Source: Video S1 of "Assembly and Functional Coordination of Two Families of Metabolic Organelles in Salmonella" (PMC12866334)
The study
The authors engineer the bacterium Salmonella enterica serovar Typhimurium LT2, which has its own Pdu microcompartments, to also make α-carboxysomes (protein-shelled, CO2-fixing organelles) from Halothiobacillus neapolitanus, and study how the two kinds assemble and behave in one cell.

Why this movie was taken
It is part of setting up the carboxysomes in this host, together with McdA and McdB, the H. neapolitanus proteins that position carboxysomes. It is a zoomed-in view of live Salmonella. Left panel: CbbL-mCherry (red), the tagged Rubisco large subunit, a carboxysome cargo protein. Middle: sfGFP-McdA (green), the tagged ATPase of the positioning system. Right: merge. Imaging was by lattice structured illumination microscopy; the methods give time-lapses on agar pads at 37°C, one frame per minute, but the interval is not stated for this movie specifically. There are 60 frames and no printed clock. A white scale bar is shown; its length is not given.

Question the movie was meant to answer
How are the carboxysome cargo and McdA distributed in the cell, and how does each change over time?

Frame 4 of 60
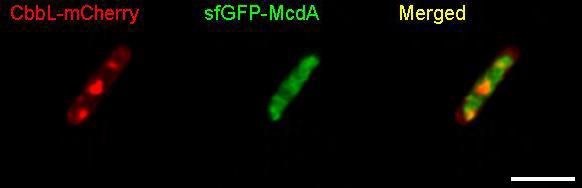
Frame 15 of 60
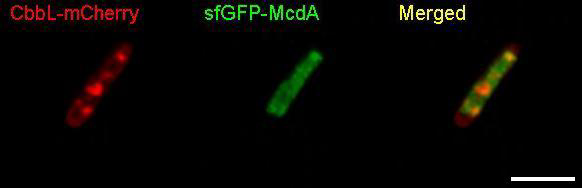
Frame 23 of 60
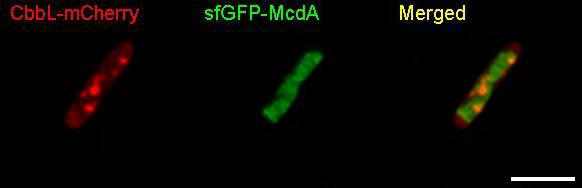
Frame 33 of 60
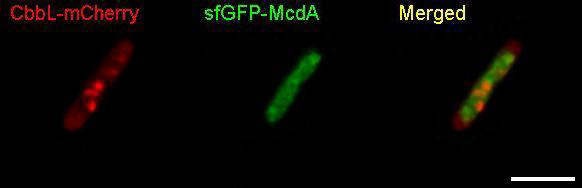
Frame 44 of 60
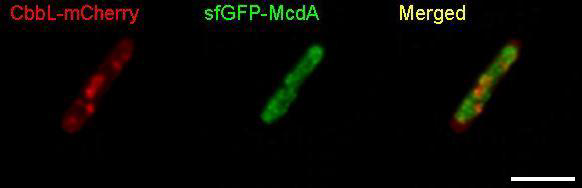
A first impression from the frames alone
One cargo focus keeps to the same lateral side of the cell while it travels along the long axis. Frames: after frame 4 this focus sits off-axis toward one side wall and is still on that side at 15-24, 29-36 and 46-53, although it moves inward and later outward. Only toward 55-60 is it nearer the axis. Inference: a freely diffusing body should sample both sides over this many frames, so it may be confined to a groove between nucleoid and envelope, attached to one nucleoid face, or blocked by neighbouring assemblies. The notes treated movement only along the length.

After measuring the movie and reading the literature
One carboxysome spot stays on one cell side
In one engineered Salmonella cell, one of three followed carboxysome spots stayed off-centre towards the same side wall for nearly an hour while shifting along the cell, but slow random motion is enough to produce this.

The tests that would settle this could not be run: there is one cell, no depth, no DNA stain, no nucleoid compaction and no movie without McdA/McdB. One test that I could run came out against confinement.

The cell makes carboxysomes together with McdA/McdB, which spread them along the nucleoid. The reader saw one cargo focus keep to one flank. That is real for 1 of 3 foci followed in 1 cell. In cell coordinates it is on the same side in 50 of 50 frames from 4 to 53, and in all of frames 1-58, about 137 nm off the midline if the bar is 2 um; at frame 42 it is nearly on the axis. Midlines from either channel agree and the midcell focus is centred, so curvature, drift and misregistration do not explain it. Some fast jumps and a late pair of dim foci leave its identity a little uncertain.

The reader inferred that a freely diffusing body should visit both sides. It need not. These clusters are slow. Simulated free walks keep to one side for 50 min in 11-13% of tracks at the paper's mean diffusion coefficient and 33-38% at 4e-6 um2/s; among three foci, at least one would do so in about 30-76% of cells over that range. The other two foci do not behave this way: midcell sits on the axis, and the upper focus spends 38 frames on one side and 16 on the other.

Over the whole track the focus wanders far more along the cell than across it, which first suggested a transverse hold. But most of that comes from two drift periods. In frames 20-47, without drift, lateral and longitudinal displacements are alike. What remains for a hold is the small lateral spread and rapid return to an off-axis position; a strict match in simulation is rare, 0-8%, but was chosen after seeing the data. McdA overlaps the focus rather than leaving a gap there, against a groove outside the nucleoid. A faint signal on the opposite flank was selected for its side and is not one proven object. One focus in Video S2 also stays on one side, but overlays spoil the measurement.

The paper gives local mobility and unsplit MSDs; I found no lateral analysis in the text, Figs 1, 2 and 5, or the supplement legends. Fig S3 could not be displayed. Distance from the axis, confinement and zig-zag packing of carboxysomes are published for Synechococcus. What is left is one lateral dwell, most likely ordinary slow motion. Splitting long- and short-axis displacements over the authors' 118 alpha-CB cells would decide.

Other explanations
1. Weak transverse hold on or in the nucleoid (about 25%). For: over frames 4-53 lateral MSD stays near 4,000 nm2 while longitudinal MSD reaches 59,000 at 20 min, and lateral position returns quickly to an offset. Against: that anisotropy comes from the two drift periods and vanishes in frames 20-47; upper focus changes side.
2. Groove between nucleoid and envelope (about 5%). Against: McdA is not displaced from the focus; green centroid +1.0 +/- 1.1 px towards the focus, -0.1 in flanking slices. Not excluded, as there is no DNA stain or z.
3. Blocking or repulsion by neighbours, zig-zag packing (about 8%). For: a faint opposite-side signal in 31 of 31 detections, though selected for that side and spread along the half, so not one proven object; packing known in Synechococcus. No perturbation here.
4. Axis, drift or channel artefact (about 2%). Against: two midlines agree; midcell focus centred.

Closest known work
Nearest, opened: PMC12506020 (passages): Synechococcus carboxysome distance from the medial axis and confinement radius depend on nucleoid compaction. Same: off-axis position and confinement measured. Differs: beta-carboxysomes, population data; no side-switching times in the passages read. Left as new: only one 2D dwell of an alpha-carboxysome focus in Salmonella.
PMC6328274 (opened, passages): carboxysomes near the central axis, spreading off-axis when McdA/B is lost or McdA is overproduced; hexagonal/zig-zag packing. Differs: no lateral dwell of single tracks.
PMC4935973 (opened, passages): ParABS complexes inside the nucleoid, at its periphery without ParA. Different cargo.
PMC12204374 (opened, passages): H. neapolitanus carboxysome clusters; local excursions over the nucleoid; kymographs.
PMC5966378, PMC4123723: search result only, nucleoid occlusion of large complexes.

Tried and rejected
Curvature or registration as cause: rejected. General rule for foci: rejected, 1 of 3. Transverse confinement from MSD anisotropy, my first reading: weakened when drift periods are removed. McdA-free groove: not seen. Clean tracking of Video S2: limited by overlays. Could not be run: 3D tracking, many cells, nucleoid stain, nucleoid compaction, -McdAB movie.

